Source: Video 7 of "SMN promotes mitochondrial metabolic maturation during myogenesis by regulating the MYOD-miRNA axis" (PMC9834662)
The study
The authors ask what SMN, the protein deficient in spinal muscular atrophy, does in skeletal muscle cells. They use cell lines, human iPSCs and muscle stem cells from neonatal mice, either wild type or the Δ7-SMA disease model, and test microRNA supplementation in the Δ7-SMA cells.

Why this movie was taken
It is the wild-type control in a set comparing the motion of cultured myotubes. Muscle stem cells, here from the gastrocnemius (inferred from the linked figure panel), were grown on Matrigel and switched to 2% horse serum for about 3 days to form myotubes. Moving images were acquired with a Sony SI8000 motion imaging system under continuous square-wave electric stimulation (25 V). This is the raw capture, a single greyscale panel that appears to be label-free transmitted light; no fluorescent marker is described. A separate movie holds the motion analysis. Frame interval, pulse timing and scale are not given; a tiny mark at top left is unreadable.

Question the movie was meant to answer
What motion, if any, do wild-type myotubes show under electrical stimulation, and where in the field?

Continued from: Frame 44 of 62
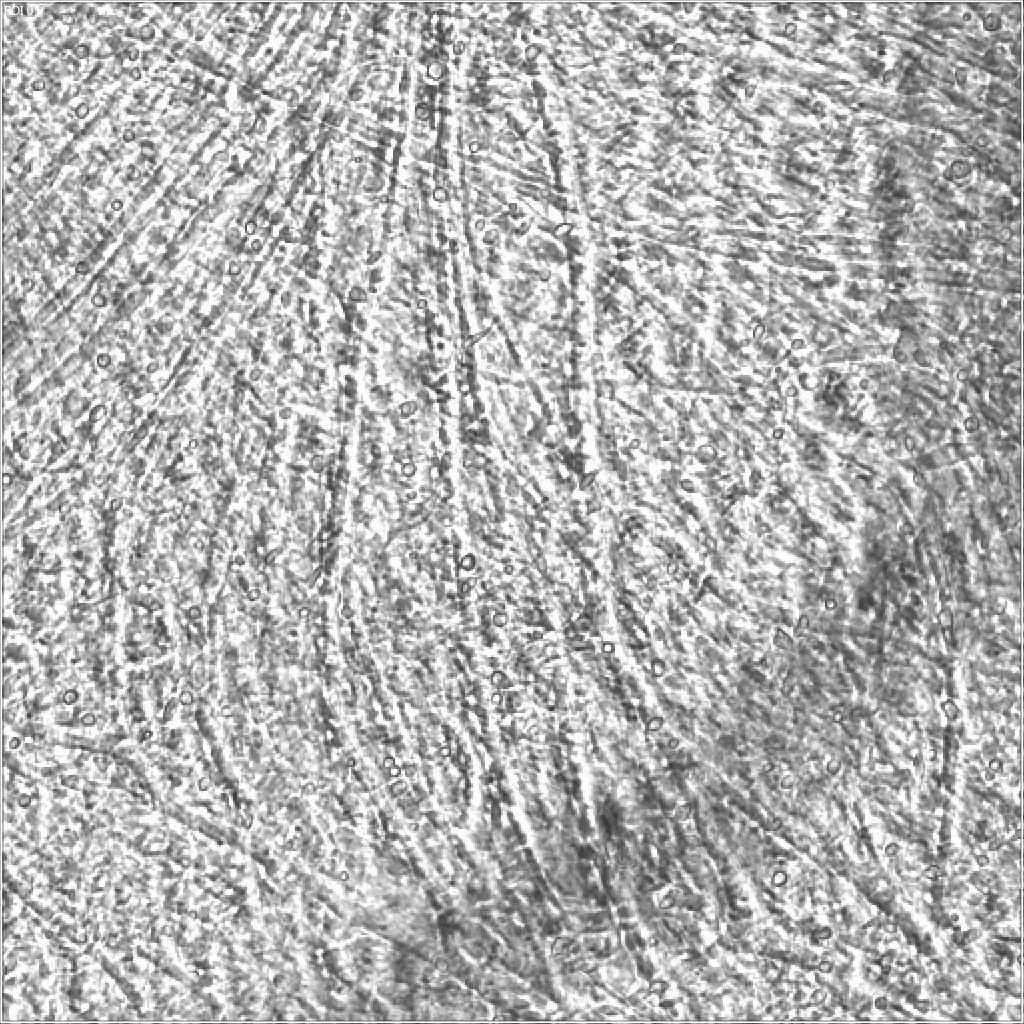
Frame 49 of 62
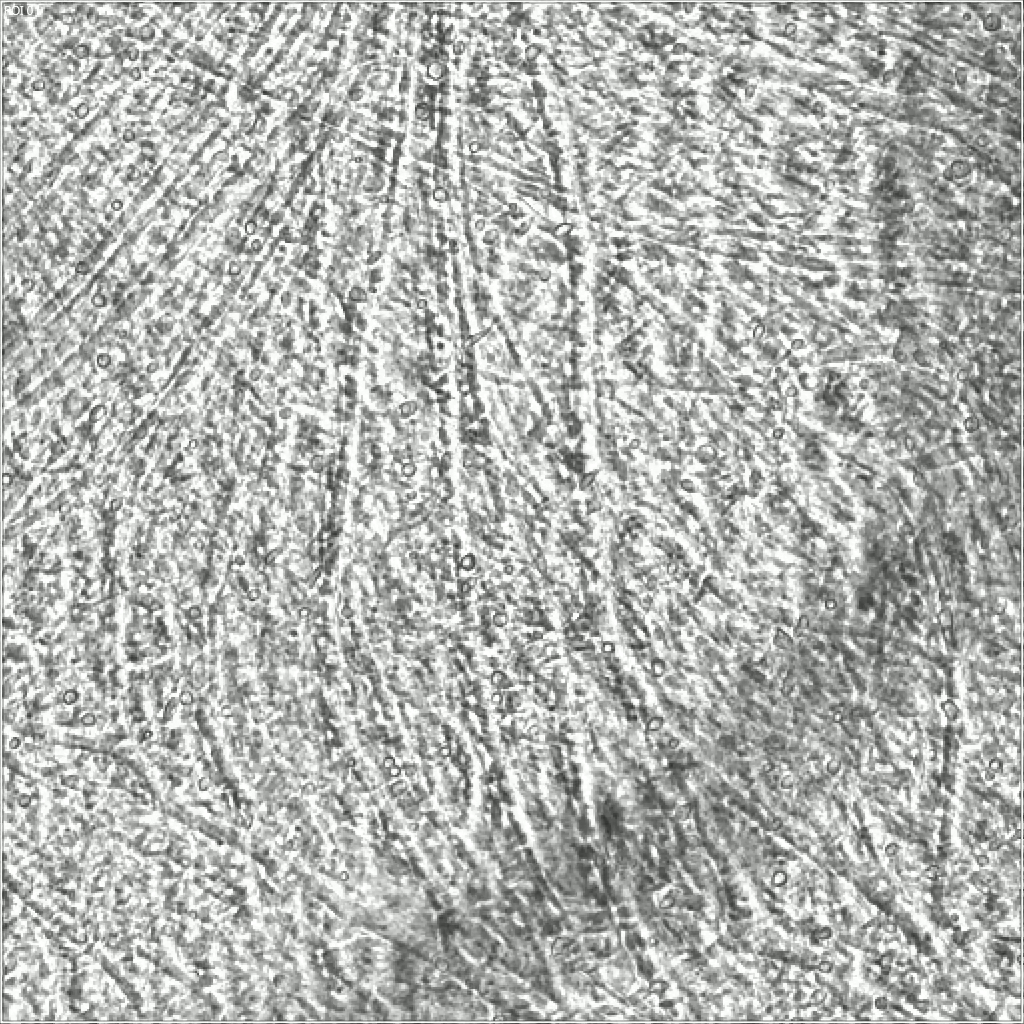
The curved myotubes twitch at frame 46, relax by 48, and begin another contraction at frame 49. At 46 the inner strands shift by about six ten-thousandths of the field's width toward the inner side of their bend. At 49 the outer strands and part of the long straight myotubes join them, so the new contraction already covers more of the sheet.

The junction where the oblique fan meets the long myotube is a poor place to judge activity, because it moves little even when the curved cells are contracting. Cells pulling there from different angles may balance one another, or be held firmly. The short interval between the two contractions means that calcium uptake and recovery of excitability are fast enough to support closely spaced twitches. Whether one was driven by a pulse and the other was spontaneous cannot be told without the pulse record.

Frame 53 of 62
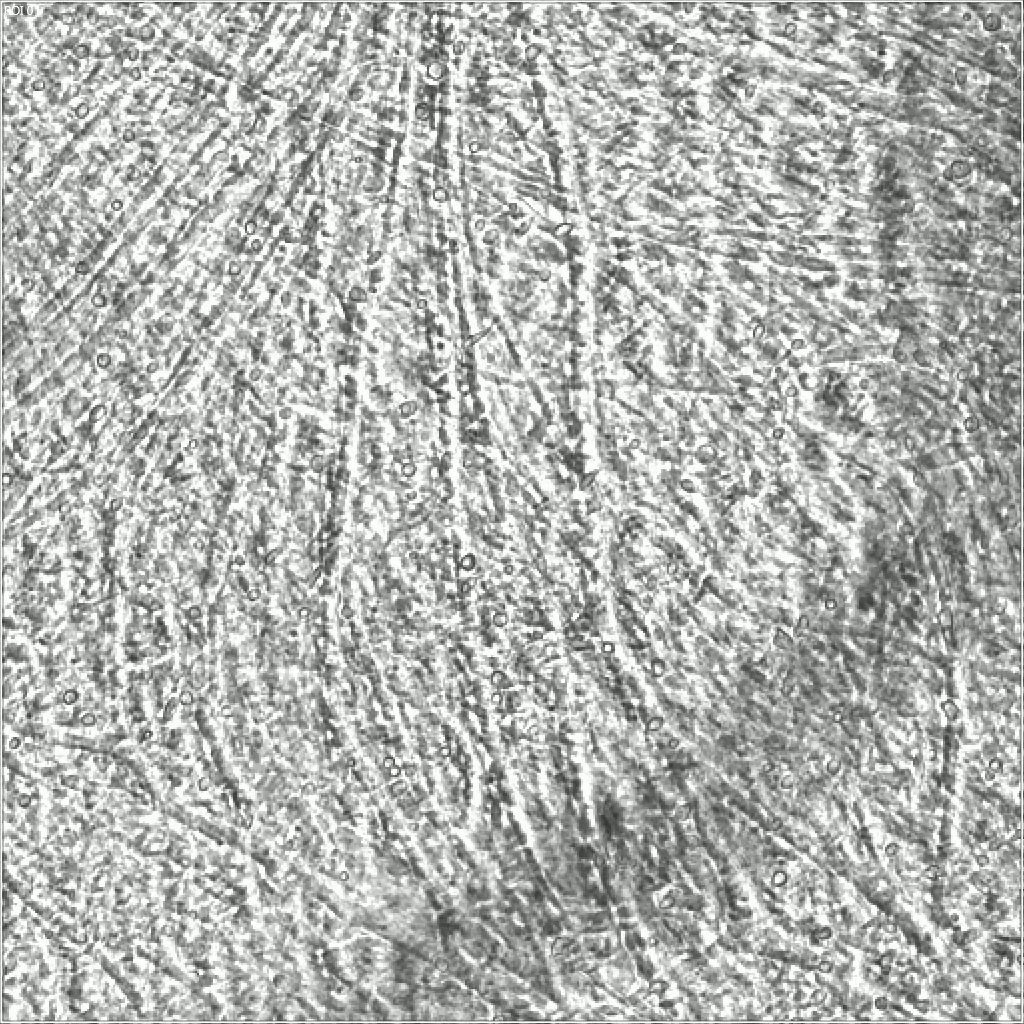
The myotubes pass through another broad contraction, greatest at frame 50, and are relaxed again by 53. The inner curved strands move furthest, about eight ten-thousandths of the field's width from rest, and the outer curved strands and long straight myotubes shift with them. Strands near the opposite edge move inward at the same time. The movement eases at 52 and is gone at 53.

This repeats the broad contractions at frames 17–18 and 34, so the large ones come about every 16–17 frames. Such regular return in cells lying far apart is what pacing by pulses would give: each pulse depolarises many myotubes at once, and smaller twitches in between involve fewer cells. Round bodies among the curved myotubes shift in the same direction as the cells around them, so at least some are attached to the sheet. The pulse times are still not given, so the pacing is inferred from regularity.

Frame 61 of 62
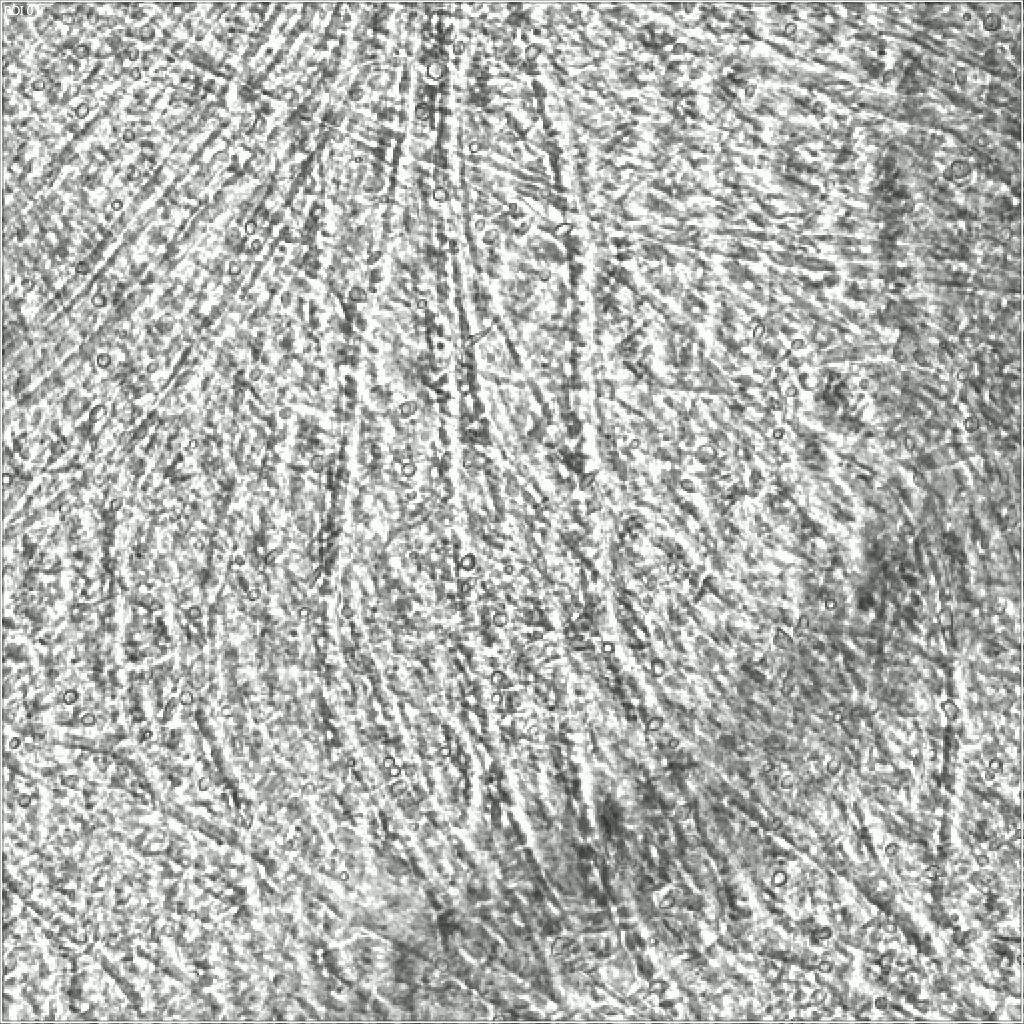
The inner curved myotubes twitch once more at frame 57 and return within a frame or so. They shift about one two-thousandth of the field's width toward the inner side of their bend. The outer curved strands move less, and the fan and long straight myotubes show no clear response. From 59 to 61 the curved cells are close to rest.

The twitch comes about seven frames after the broad contraction at frame 50, and is again smaller and more local, much as the ones at frames 40–41 followed that at 34. The alternation of broad and limited contractions would arise if excitability differs between myotubes, so that some fire on occasions when the rest stay silent.

The cells show no visible harm from this activity. None rounds up, retracts or peels from the Matrigel, and they keep returning close to the same place, so there is no sign of the hypercontraction that calcium overload can cause. The recording may be too brief for such damage to develop.

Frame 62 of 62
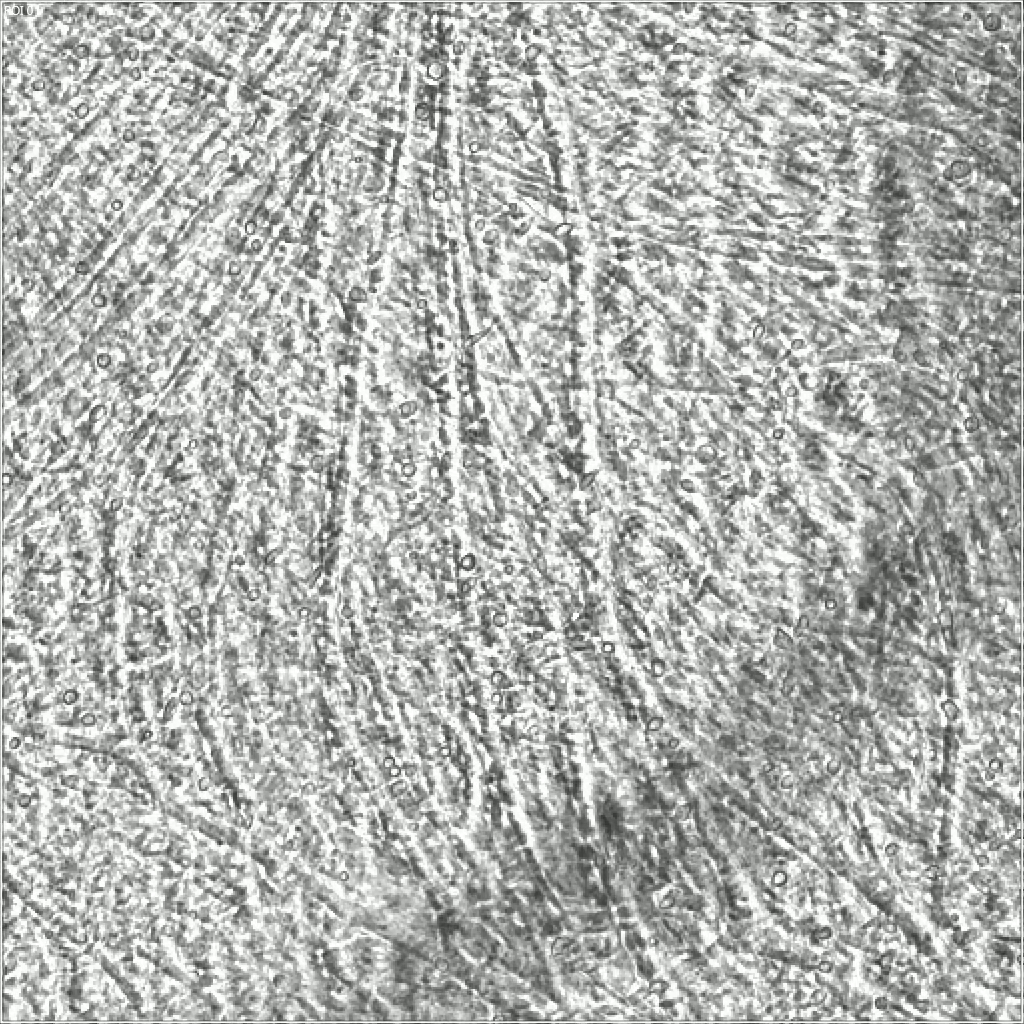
The curved myotubes begin a new contraction in the last frame. Between frames 61 and 62 they shift together toward the inner side of their bend, by about two to four ten-thousandths of the field's width, while strands near the opposite edge move inward to meet them. The pattern matches the earlier twitches in place and direction, and comes about five frames after the one at frame 57. The recording ends before any recoil, so the size of this contraction is unknown.

Across the movie, then, the wild-type myotubes have working contraction and relaxation, strongest in the curved cells and weak in the fan. Because the movements are so small, a Δ7-SMA culture should be compared with this control by measured displacement, extent and timing, not by whether motion can be seen by eye.

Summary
Wild-type muscle stem cells have fused into a dense sheet of long myotubes, which fan out from one edge of the field and curve together further down. The myotubes contract and relax repeatedly. The movements are under a thousandth of the field's width, too small to catch easily by eye but clear when displacement is followed. The curved myotubes below the fan shift toward the inner side of their bend and swing back, which is how a curved cell held at its ends should move when it shortens and relaxes. Strands near the opposite edge move the other way at the same moments, so the sheet is drawn inward from both sides.

The broadest contractions peak at frames 17–18, 34 and 50, about 16–17 frames apart. Smaller and more local ones come at about frames 23, 29, 40–41, 46 and 57, and a new contraction is starting at frame 62. The first five frames may show the end of an earlier one. Known physiology explains the cycle: a pulse depolarises the membrane, Cav1.1 opens RyR1, calcium lets myosin pull on actin, and SERCA restores rest. Only the movement is seen here, not these steps. The cells stay elongated and attached, without visible damage. Frame interval and pulse timing are unknown, so neither rate nor twitch duration can be given in seconds.

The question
Wild-type myotubes show repeated small twitches with full recoil. The movement is strongest in the curved myotubes below the fan, especially the strands on the inner side of the bend. It is weaker in the long straight myotubes and in scattered strands near the opposite edge, and small in the oblique fan. Frames 48, 50 and 53 show rest, contraction and relaxation best; frames 34 and 36 show another peak and return. The separate motion analysis of this culture marks the same regions. Pacing by the pulses is likely, because distant cells move together and the broad contractions recur regularly, and in C2C12 myotubes contraction does follow the pulses (PMC3534077). It is not proven, since no pulse is marked. Which strands contract and which are tugged by neighbours cannot be told. Video compression limits the measured sizes and may hide small twitches, particularly in frames 6–11.

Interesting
1. The curved myotubes twitch between the broad contractions, which come about three times less often. These extra twitches could be spontaneous beats in more excitable cells, or pulses that reach threshold only in some. Another wild-type culture and a Δ7-SMA culture from the same set also move about every 16–17 frames, which favours the slower rhythm as the pulse rate if all were filmed and paced alike. I am moderately confident of the two levels, less so of the cause. Recording pulse times and calcium together, with the stimulator on and off, would decide.

2. The fan hardly moves while the curved cells do. Its myotubes may be less mature, or may pull just as hard along a straight course between firm ends, with little sideways movement. Calcium imaging with traction force microscopy, followed by α-actinin staining, would separate these.

3. Round bodies among the curved myotubes move in the same direction as the cells around them, so at least some are attached. They could be dying cells, debris or rounded unfused myoblasts; I have low confidence in their identity. Viability dye, cleaved caspase-3 and MyoD staining would identify them.

